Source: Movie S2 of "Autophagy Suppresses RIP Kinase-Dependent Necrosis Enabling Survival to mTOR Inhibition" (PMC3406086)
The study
The authors treat human renal cell carcinoma lines with the mTOR inhibitor CCI-779 (temsirolimus), with chloroquine (CQ), which prevents lysosome acidification and so blocks the degradation step of autophagy, or with both, and examine how the cells respond.

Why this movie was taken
It is one of 16 time-lapse movies comparing RCC4 and A498 cells, with or without re-expressed VHL (both lines are VHL-mutant), under normal growth conditions, CQ alone, CCI-779 alone, or both drugs. This one shows RCC4 with VHL in 40 µM CQ alone. It is a single greyscale field, with no fluorescent marker described, taken on an inverted microscope in an environmental chamber. Images were acquired every 10 min for 30 h. When CQ was added relative to the first frame is not stated. The text printed at the top appears to be stage coordinates, not a clock. No scale bar is given.

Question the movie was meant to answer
How do RCC4 cells with VHL look and behave over time in chloroquine alone?

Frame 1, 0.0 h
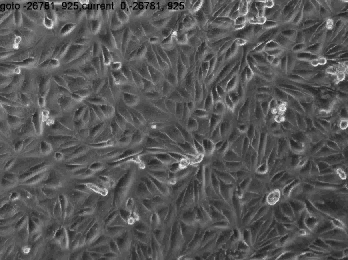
These RCC4 cells are kidney carcinoma cells, probably of proximal tubule origin, with VHL put back so that they can again mark HIF-α for degradation in normal oxygen. Like other cells, they recycle proteins and worn organelles by autophagy: a double membrane closes around cargo, fuses with a lysosome, and acid hydrolases digest the contents. Chloroquine is a weak base that becomes protonated and trapped in lysosomes. In other work it swells them (PMC5596595) and hinders fusion, so undigested autophagosomes pile up; how far it raises lysosomal pH is disputed (PMC9701069), and in retinal cells at low doses the pH partly recovers (PMC10411645). With mTOR left uninhibited here, the movie asks whether losing that last step alone harms the cells.

At the start the population looks largely healthy. The cells form a nearly confluent sheet, flat, spindle-shaped to polygonal, and aligned with their neighbours in local swirls, which indicates firm attachment to the substrate. A minority have rounded up and refract strongly in phase contrast. The smooth single ones and the close pairs could be in or just past mitosis, whereas the lumpy clusters on the sheet look more like dying cells or debris; one frame cannot settle this. Widespread vacuoles are not evident, although individual autophagosomes would be too small to see here, and how long the drug has acted is unknown.

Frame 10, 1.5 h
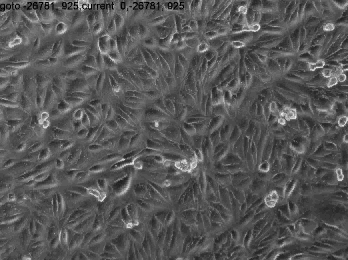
The sheet keeps its adhesion and local alignment while individual cells shift and change shape within it, so chloroquine alone has caused no general collapse or detachment by 1.5 h. Fine bright specks become more noticeable across the flat cells, especially from about 1 h. They could be acid compartments swelling as trapped chloroquine draws in water, but a small focus change could also reveal granules that were already there, and the specks cannot be identified without a marker.

A few cells have newly rounded, including an isolated one in the upper part of the sheet by 1.3 to 1.5 h. Both mitotic entry and injury begin with loss of spreading, so their fate is still open. Several rounded pairs and the large, internally subdivided oval body persist without respreading, which weakens the mitotic reading for them. The lumpy clusters also remain, with one loosening into distinct round bodies, consistent with cells that were already dying or poorly attached.

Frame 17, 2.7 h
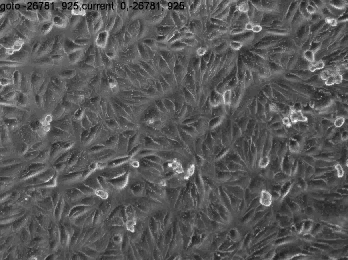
The sheet stays attached and almost continuous under chloroquine, with cells still sliding past one another and reshaping, so blocking lysosomal degradation has not caused acute, population-wide failure by 2.7 h. Fine specks persist and become somewhat more numerous over the flat cells from about 2 h, while cell edges stay equally sharp. That makes a focus shift less likely and fits gradual swelling of drug-loaded lysosomes, but other granules are still possible, and no large vacuoles have appeared.

Rounding continues in single cells, not as a wave. One newly rounds beside the clusters near the right edge by about 2.3 h. Near the left edge of the upper sheet, a smooth two-lobed body turns knobbly between 1.7 and 1.8 h and stays lumpy, as blebbing of a dying cell would make it, which argues against a completed division. Not far from it, a rounded cell becomes less refractile beside a neighbour that was already there, so that pair is not a fresh division. The central lumpy cluster splits into two groups, and the large oval body stays raised without respreading. Both fit loosely attached, probably dying cells, which may predate the drug.

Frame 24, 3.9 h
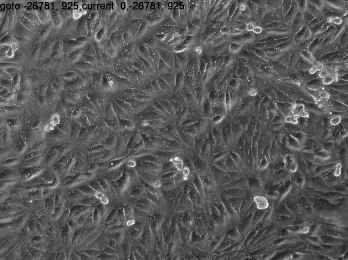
Most of these RCC4 cells still tolerate chloroquine, staying spread, attached and motile, but one site now shows what looks like local cell breakdown. Near the right edge, between the established clusters, a patch of fine granules appears between 3.0 and 3.4 h, then gathers by 3.9 h into refractile lumps with particles scattered around them. A cell retracting and blebbing, as in apoptosis, would produce this, although debris settling from above could too; one such event cannot be blamed on the drug.

Other cells lose their rounded shape: one near the upper left and one in the right half become flatter and less refractile, so rounding here is not always terminal. At lower left, an oval body narrows into two lobes by 3.7 to 3.9 h, possibly cytokinesis or a dying cell fragmenting. The large oval body remains raised.

Specks stand out more over many flat cells, with about twice as many distinct ones as at the start. Cell edges are no sharper, so focus explains little of this, and an untreated companion field of the same cells shows only about a third as many. Swelling lysosomes are now the stronger reading, though no marker identifies them. Large vacuoles are still not evident.

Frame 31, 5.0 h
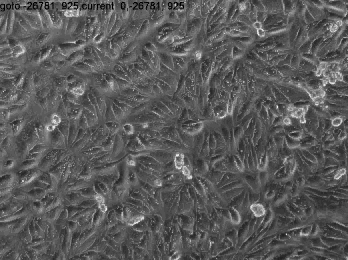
The RCC4 sheet still holds under chloroquine, with spread cells staying attached and shuffling past one another, while single cells leave the flat state independently. Near the centre, one cell thickens into a raised oval from about 4.4 h, and another to its left rounds up. Both could be entering mitosis or losing adhesion. In the opposite direction, the compact body at lower left lengthens, perhaps respreading. The small round body in the upper right half vanishes between 4.2 and 4.4 h and leaves no spreading outline, so a loosely held body floating away is likelier than a cell flattening.

Some cells look more clearly damaged. The smooth pair near the upper right corner becomes lumpy by 5.0 h, as blebbing would make it, and a lumpy body appears at upper left between 4.9 and 5.0 h, fast enough that drifting debris is also possible. The two-lobed body at lower left stays knobbly without spreading daughters, weakening the cytokinesis reading.

Specks remain abundant, compatible with swollen lysosomes, but large vacuoles are still absent.

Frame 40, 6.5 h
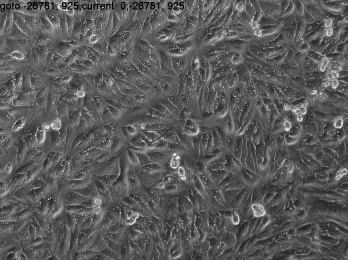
Individual RCC4 cells keep failing within a sheet that otherwise tolerates chloroquine. The lumpy body between the right-hand clusters, suspected earlier of being a cell breaking down, still has a tapering tail at 5.0 h. By 5.2 h its bulk is gone and only small refractile particles remain, with a faint granular patch around them. So abrupt a loss suggests a dying cell releasing its last attachments and floating off, though its bulk could also have joined the cluster above. That cluster then loosens and shrinks into two groups by 6.4 h, probably as loosely held bodies drift off.

The compact body at lower left, which I suggested was respreading, instead contracts into a lumpy mass from 6.0 h, so injury is now more likely. Another cell thickens in the upper right half by 5.7 h. The raised central cell has not visibly divided after two hours, weakening mitosis, while its left neighbour begins to flatten.

Fine specks are spread across flat, attached cells, more than twice as many as in the untreated companion field at this time, consistent with enlarged lysosomes; large vacuoles remain absent.

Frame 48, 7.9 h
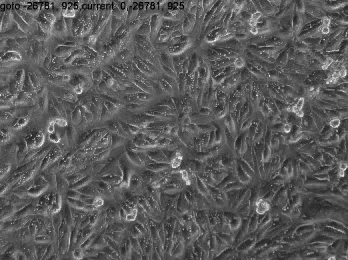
One RCC4 cell appears to enter an abrupt terminal phase. The large oval body at lower right, raised since the start, keeps a fairly smooth outline to 6.7 h, then contracts into a multi-lobed mass by 7.0 h. Lobes forming this fast suggest actomyosin-driven membrane blebbing, as in apoptosis. By 7.9 h the mass is rounder but still subdivided, with no respreading. Having been abnormal from the outset, it says little about chloroquine toxicity.

Other cells recover. The raised central cell flattens back into the sheet by 7.7 h without a visible division, so its rounding was probably a reversible loss of spreading. The small oval cell beside the blebbing body also broadens and loses refractility from about 7.4 h. On the left, however, another raised body appears below the existing pair by 7.4 h; its fate is open.

Elsewhere cells stay attached and speckled, consistent with enlarged lysosomes, without large vacuoles: blocked degradation remains tolerated by most.

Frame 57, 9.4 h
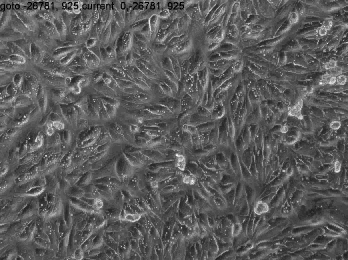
Several raised RCC4 cells rejoin the sheet, so at this stage chloroquine leaves adhesion dynamic and often reversible. The smooth round cell in the upper right half loses its refractile rim between 8.0 and 8.4 h, most simply by flattening without an obvious division, though it could have detached. Above it, a lumpy group broadens by 8.7 h and is replaced by low, speckled cells by 9.4 h. Respreading would require new focal adhesions and actin-driven protrusion, so lumpiness alone was a poor sign of death. The raised body below the left-hand pair also disappears by 8.4 h, by flattening or floating off. The injured-looking mass at lower left lengthens again, weakening my reading of irreversible damage.

Others round up, including one near the upper right by about 9 h. The blebbed body at lower right becomes rounder but does not respread, and the right-edge cluster resolves into separate round bodies, consistent with loosely attached or dying cells. Specks persist without large vacuoles.

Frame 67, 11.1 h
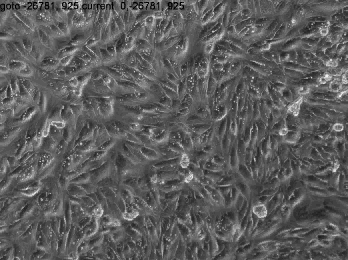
Raised RCC4 cells are still actively remodelling their shape, so rounding under chloroquine does not yet mean loss of contractility or adhesion. The rounded left-hand group, compact at 9.4 h, draws out into smooth, narrow bodies by 9.9 to 10.2 h, and the lower one tapers along the neighbouring cells by 11.1 h. This suggests renewed attachment and protrusion, although neither has flattened fully. The triangular body at right likewise stretches toward the nearby cluster by 10.7 h and then shortens, as a tethered, contractile cell would.

The mass at lower left lengthens until 9.9 h, then separates into a compact, lumpy body and a lower one beside it. Without spreading daughters, fragmentation or retraction of two touching cells is likelier than division. The small body near the right edge breaks into weaker, smaller pieces from about 10.6 h, consistent with death or detachment.

Most cells remain flat and motile. Specks persist, often grouped within individual cells as lysosomes would be, without obvious large vacuoles.

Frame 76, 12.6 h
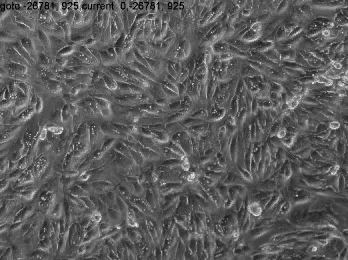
Chloroquine-treated RCC4 cells keep losing adhesion one at a time, while the left-hand pair reshapes without settling. Its extended bodies shorten from 11.4 h and look subdivided inside by 11.6 to 11.7 h, but by 12.6 h they are again two smooth-edged, elongated bodies meeting at an angle. Contraction followed by relaxation in cells still partly tethered would explain this; neither body has flattened, so my reading of reattachment gains no support, but collapse is not shown either. To their lower right, a spread cell pulls into a small refractile body by 12.1 to 12.4 h; mitosis and injury both remain possible.

At lower left, a lumpy body appears to lose its tail by 12.4 h, as if its last adhesion had released, while material beside it condenses to a small bright remnant, consistent with a dying cell fragmenting. The triangular body at right also narrows into a smaller, lumpy chain.

Most neighbours stay flat and attached. Several on the left hold distinct clustered granules, consistent with swollen, undegraded lysosomes, but these were already present at 11.1 h.

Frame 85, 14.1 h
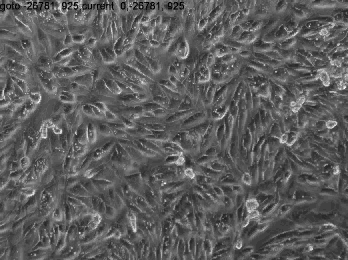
The RCC4 sheet continues to lose spread cells one by one under chloroquine, and a fresh case appears beside the blebbed body at lower right. A low cell edge beneath that body brightens from 13.1 h, folds up with a tapering tail by 13.4 h, and thickens into a lumpy mass by 14.1 h. A neighbour retracting on its last adhesions, with actomyosin pulling the cell inward, would produce this; the older body extending its own material is less likely but possible. Just above, a cell at the tip of an aligned bundle rounds into a small oval from about 13.4 h, its fate open between mitosis and injury.

The left-hand pair, two smooth bodies at 12.6 h, arches up into several finger-like lobes by 13.4 h, so it still contracts and extends without spreading. The small body to its lower right loses refractility without clear daughters, favouring partial respreading.

Most cells remain attached and speckled, without obvious large vacuoles, so the population still tolerates blocked degradation.

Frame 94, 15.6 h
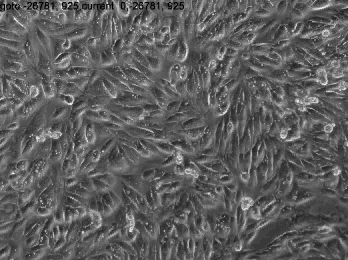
Chloroquine-treated RCC4 cells again follow opposite courses side by side. In the lumpy group at right, the main body stretches until 14.6 to 14.7 h, turns knobbly by 15.1 h and separates into small, scattered lobes by 15.4 h, with no daughters spreading. Contractile blebbing followed by fragmentation, as in apoptosis, would produce this sequence, although loosely joined dying cells could also come apart. The left-hand pair likewise draws its finger-like lobes back into small lumps by 15.6 h.

Nearby, one member of a raised pair sinks into a low crescent while its partner stays round, probably partial respreading. The oval at the tip of the aligned bundle also loses its closed, refractile outline without dividing, which weakens mitosis. The folded mass below the blebbed body flattens too, so its retraction at 14.1 h was at least partly reversible.

New rounded outlines appear at upper left and upper centre, their fate open. Most cells remain attached and speckled, so losses are still local.

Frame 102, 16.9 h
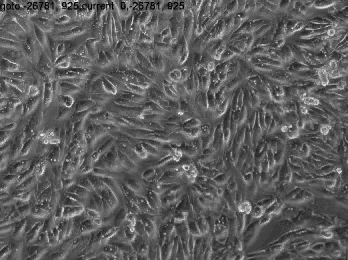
Cells in the chloroquine-treated RCC4 sheet keep recovering and failing side by side. Below the blebbed body at lower right, the formerly folded mass draws up by 16.8 to 16.9 h into a small, pale, rounded outline against that body, while flat cell edges beneath it stay spread. Its flattening was therefore temporary or incomplete, which weakens the case for recovery; the blebbed body itself stays compact and lobed. In the pair to the right, the round partner instead shrinks from about 16.4 h and leaves small refractile pieces beside the low crescent by 16.9 h, as a fragmenting or detaching cell would. The left-hand pair loosens into a patch of small round lobes, favouring breakdown over renewed spreading. The scattered lobes at right gather into a lumpy oval, so their separation was not final dispersal.

Near the centre, a rosette of round vesicles becomes distinct within the sheet from about 16.4 h. These could be lysosomes swollen by trapped chloroquine, although lipid droplets or focus could explain them. Most cells remain attached without extensive vacuolation.

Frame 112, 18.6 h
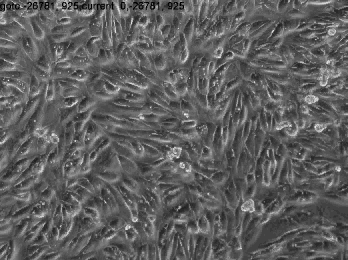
The RCC4 sheet still remodels actively under chloroquine, so blocked degradation has not yet stopped the actin-driven shape change and adhesion turnover of most cells. In the lower-left swirl, cells forming a curved edge straighten and draw out by 17.8 h. The lumpy mass lying there splits between 17.3 and 17.9 h into two small refractile pieces, one lodged at the tip of a drawn-out cell, so that bead is more likely a remnant of a dying body than the cell's own retracting end.

The two rounded outlines at upper left have gone by 18.6 h: one subsides into a low oval, most likely respreading, while the other may have flattened or detached. No daughter cells are evident. The left-hand patch of lobes gathers into two separate lumpy clumps without respreading, still favouring breakdown. The small pieces beside the crescent at right stretch into a short process from about 18.3 h, so my fragmentation reading was premature.

The central vesicle rosette persists throughout, making a momentary focus effect less likely and fitting swollen lysosomes, although lipid droplets remain possible. Vacuolation is still not widespread.

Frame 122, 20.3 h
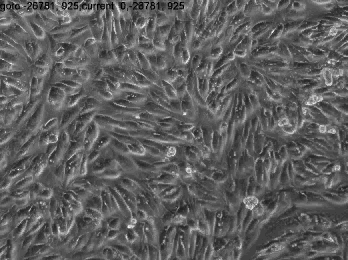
Recovery of adhesion is the clearer trend among the RCC4 cells here, so most probably still have the energy and cytoskeletal control to respread with lysosomal degradation presumably blocked. The round outline at upper centre broadens into a low oval by 20.3 h, again with no sign of division, and the round cell near the upper right corner loses its refractile rim. In the left-hand patch, one clump gives way from about 19 h to a smooth, elongated cell outline and the other fades into a thin outline. Respreading would produce this, which weakens my breakdown reading, but detachment of dying lobes over intact cells would look similar.

The short process at right draws back into a round body beside the crescent, so that extension was temporary. The lumpy body to its right separates into two small bodies by 20.3 h without spreading, more like fragmentation than division. The long-blebbed body at lower right becomes rounder and more finely subdivided, strengthening the case for terminal injury.

Flat cells keep their specks without widespread vacuolation; the central rosette no longer stands out clearly.

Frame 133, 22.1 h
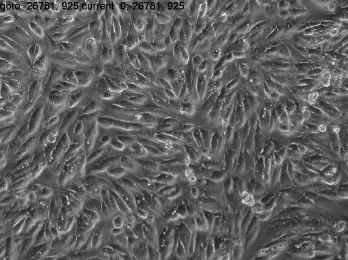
Chloroquine-treated RCC4 cells can still produce rapid shape changes, but near the centre an extension ends in renewed lobing. The small refractile body there fans out by 20.6 h, draws into a long process by 20.9 to 21.1 h, then pinches into round lobes by 22.1 h. Actin-driven extension followed by contraction and blebbing would explain this. The lobes show no spreading, so a cell failing to re-establish adhesion is likelier than division, though loosely joined dying cells could look similar. The lumpy body above it shrinks and loses refractility, either sinking into the sheet or shedding material.

At right, the round body beside the crescent gives way to low, elongated profiles by about 21.1 h, which favours respreading and further weakens my earlier fragmentation reading. At lower left, two rounded outlines stand side by side by 22.1 h but have separate origins: one is a flat neighbour that thickens from about 21.5 h, the other is the refractile bead loosening into a granular disc, so they are not daughters of a division.

The long-blebbed body becomes more irregular without flattening. Most neighbours stay attached and speckled, still without widespread vacuolation.

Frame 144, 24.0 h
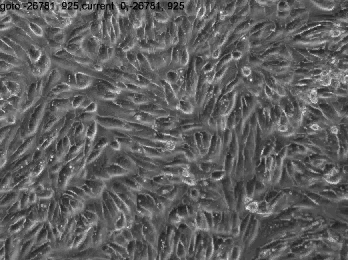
One RCC4 cell left of the central lobed body contracts and then spreads again, the fastest shape sequence here. Still low at 22.1 h, it thickens into an oval by 22.5 h, turns into a lumpy, granular mass between 22.6 and 22.8 h and fades in place from 23.1 h. By 23.8 h a single flat, spindle-shaped cell lies there, with a bright granule where the cell carried one before it rounded. Transient contraction with cortical blebbing, followed by respreading, fits best. No pair of daughters appears, so division is unlikely; a dying body breaking up over an intact cell would look similar.

The central lobed body itself dims and draws into a low, irregular shape by 23.6 to 24.0 h. It is either partly respreading, which would weaken my failed-adhesion reading, or shedding lobes. The long-blebbed body at lower right consolidates, then shrinks by 24.0 h without spreading, consistent with terminal fragmentation. The rounded outlines at lower left subside, most likely respreading, while a cell in the upper right half rounds up, its fate open.

Most cells remain attached, motile and speckled under chloroquine, without widespread large vacuoles.

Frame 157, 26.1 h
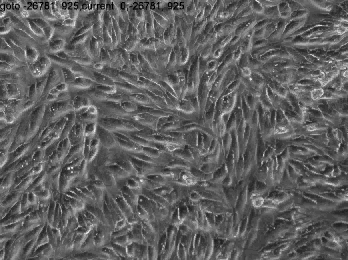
Several cells in the chloroquine-treated RCC4 sheet regain contact with the substrate over this interval, so actin-driven spreading probably still works in many of them. At right, a small round body gives way to low outlines by 25.1 h and its neighbour lengthens into a lens shape. The raised crescent below them briefly contracts at 24.6 h, then subsides. Respreading is the simplest reading, though detachment could explain the round body's loss. The rounded cell in the upper right half does not follow: its rim dims slightly but it stays round, with a subdivided interior, throughout. Rounding for more than two hours without dividing argues against an ordinary mitosis; arrested mitosis or lost adhesion remain possible.

The long-blebbed body pulls into a single round, subdivided remnant by 25.1 h and never spreads, as a dying cell would. The central lobed body dims, then becomes compact and refractile again by 25.8 h, so any respreading was incomplete.

On the left, a few flat cells now hold conspicuous, refractile granules, distinct in one from about 25.1 h. These fit lysosomes enlarged with undigested material, but lipid droplets remain possible and most cells show no such change.

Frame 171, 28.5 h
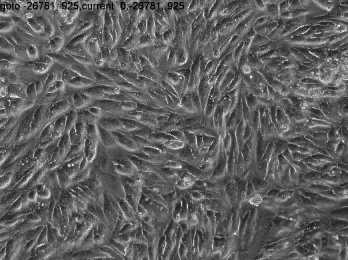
Chloroquine-treated RCC4 cells are still rearranging as a connected sheet, so contractility and adhesion turnover persist late in the recording. Along the left-hand swirl's curved edge, a ridge of short, thick cells lowers from about 27.3 h, and by 28.5 h its lower members look like one or two slender cells lying along the edge. Release of local tension with renewed spreading is the simplest explanation; I see no cell lost.

At the right, the round body below the lumpy cluster keeps a closed outline to 28.2 h and then breaks into a low, granular patch by 28.5 h, as the cluster above it already has. Respreading is possible, but the granular texture also fits dying cells crumbling onto the sheet. The rounded cell in the upper right half, the long-blebbed remnant and the central lobed body persist without spreading, while a lumpy cell above the last smooths into a lens by 28.5 h, suggesting partial recovery.

The bright granules in one left-hand cell stay together throughout, favouring stable intracellular bodies such as enlarged lysosomes or lipid droplets over drifting debris. Widespread vacuolation remains absent.

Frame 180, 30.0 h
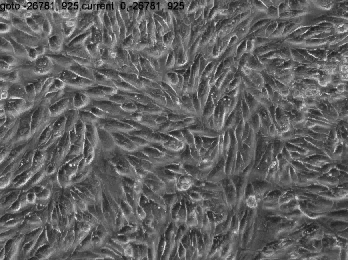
The RCC4 sheet reaches 30 h in chloroquine still connected, attached and changing shape, so presumably blocked lysosomal degradation has not caused population-wide failure within this recording. Specks persist in many flat cells. Compact groups of bright granules stay inside two of them, one in the left-hand swirl and one above the central aligned bundle, which fits enlarged lysosomes, though lipid droplets remain possible. Widespread vacuolation never develops.

Individual damage continues. The central lobed body rounds by about 29.0 h into a single outline around bright internal material. Its blebs may have merged as a dying cell swells; its long history of lobing makes mitosis less likely. The long-blebbed remnant becomes compact and round by 28.8 h, still without spreading. The rounded cell in the upper right half opens its outline from about 29.5 h, flattening or breaking up after hours without dividing. A small refractile body appears among the fan of cells at right by 29.5 h, and a sharp curved edge appears at lower right between 29.7 and 29.8 h; either could be a retracting cell or settled debris.

With no clearly traceable division, proliferation remains unresolved. An untreated companion field also carries scattered rounded and lumpy bodies to 30 h, so these losses cannot be blamed on chloroquine.

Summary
RCC4 cells with VHL restored grow as a sheet held by adhesion and reshaped by actomyosin. Autophagy normally ends when acidic lysosomes digest its cargo. Chloroquine accumulates in lysosomes and blocks that flow, though how far it raises their pH is disputed (PMC9701069), and this unlabelled movie does not show the block itself.

At 0 h the sheet was nearly confluent, with a minority of rounded or lumpy bodies already present. Faint specks became noticeable from about 1 h; distinct ones roughly doubled by 4 h, while cell edges stayed equally sharp, and tripled by about 9 h, fitting swollen lysosomes. From early on single cells rounded, and many later flattened without dividing (7.7, 9.4, 15.6 and 20.3 h), so losing spread shape was often reversible. Others probably died: the oval body at lower right, abnormal from the start, became lobed by 7.0 h and never respread. From about 16 h, compact vesicle groups or bright granules were distinct in a few cells. At 30 h the sheet was still continuous, aligned and motile, without widespread vacuolation.

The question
In chloroquine alone, most RCC4 cells with VHL stay attached, elongated and motile for 30 h. They carry speckled, occasionally strongly granular cytoplasm, and scattered single cells round, recover or apparently die. The movie answers the descriptive question fairly clearly: the 0, 6.5, 14.1, 20.3 and 30.0 h frames show continuity of the sheet, and the 6.5 to 9.4 h frames show the specks best. The companion movies help with cause. The untreated field has less than half as many distinct specks through 9 h but similar scattered rounded and lumpy bodies, so the early specks go with the drug and the single-cell losses need not. The VHL-lacking field in chloroquine gains specks on the same schedule, yet by 30 h it is full of refractile rounded cells and gaps. That hints that VHL aids tolerance, but each condition is one field and starting states differ. Autophagic flux is not visible, proliferation stays unresolved without a traceable division, and the time of drug addition is unknown.

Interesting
First, rounding is often reversible without division. This could be transient adhesion loss, stalled mitotic entry or crowding. I am fairly confident of the flattening, though detachment can mimic it, and unsure of the cause. Tracking cells with a histone reporter and a caspase-3 sensor, with and without chloroquine, would separate these.

Second, distinct specks peak near 9 h and are about a fifth fewer from 20 h on, while a few cells hold compact bright groups. Lysosomes might fuse and cluster, or partly recover; in retinal cells lysosomal pH partly returns while lysosomes enlarge (PMC10411645). Confidence is low, because crowding and lipid droplets could also explain this, and small spots slowly increase in the untreated field too. LAMP1 and neutral-lipid labelling with z-stacks would test it.

Third, cells align into longer streams and fans, clearest at 20.3 and 30.0 h, while raised bodies become fewer. Local alignment also rises in the untreated field, so it need not involve the drug. Crowding and contact guidance between cells could build this order, and dying bodies might be shed or engulfed. I am moderately sure of the alignment and unsure of the fate of the bodies. Measuring orientation order against density, and tracking labelled dead cells, would test both.

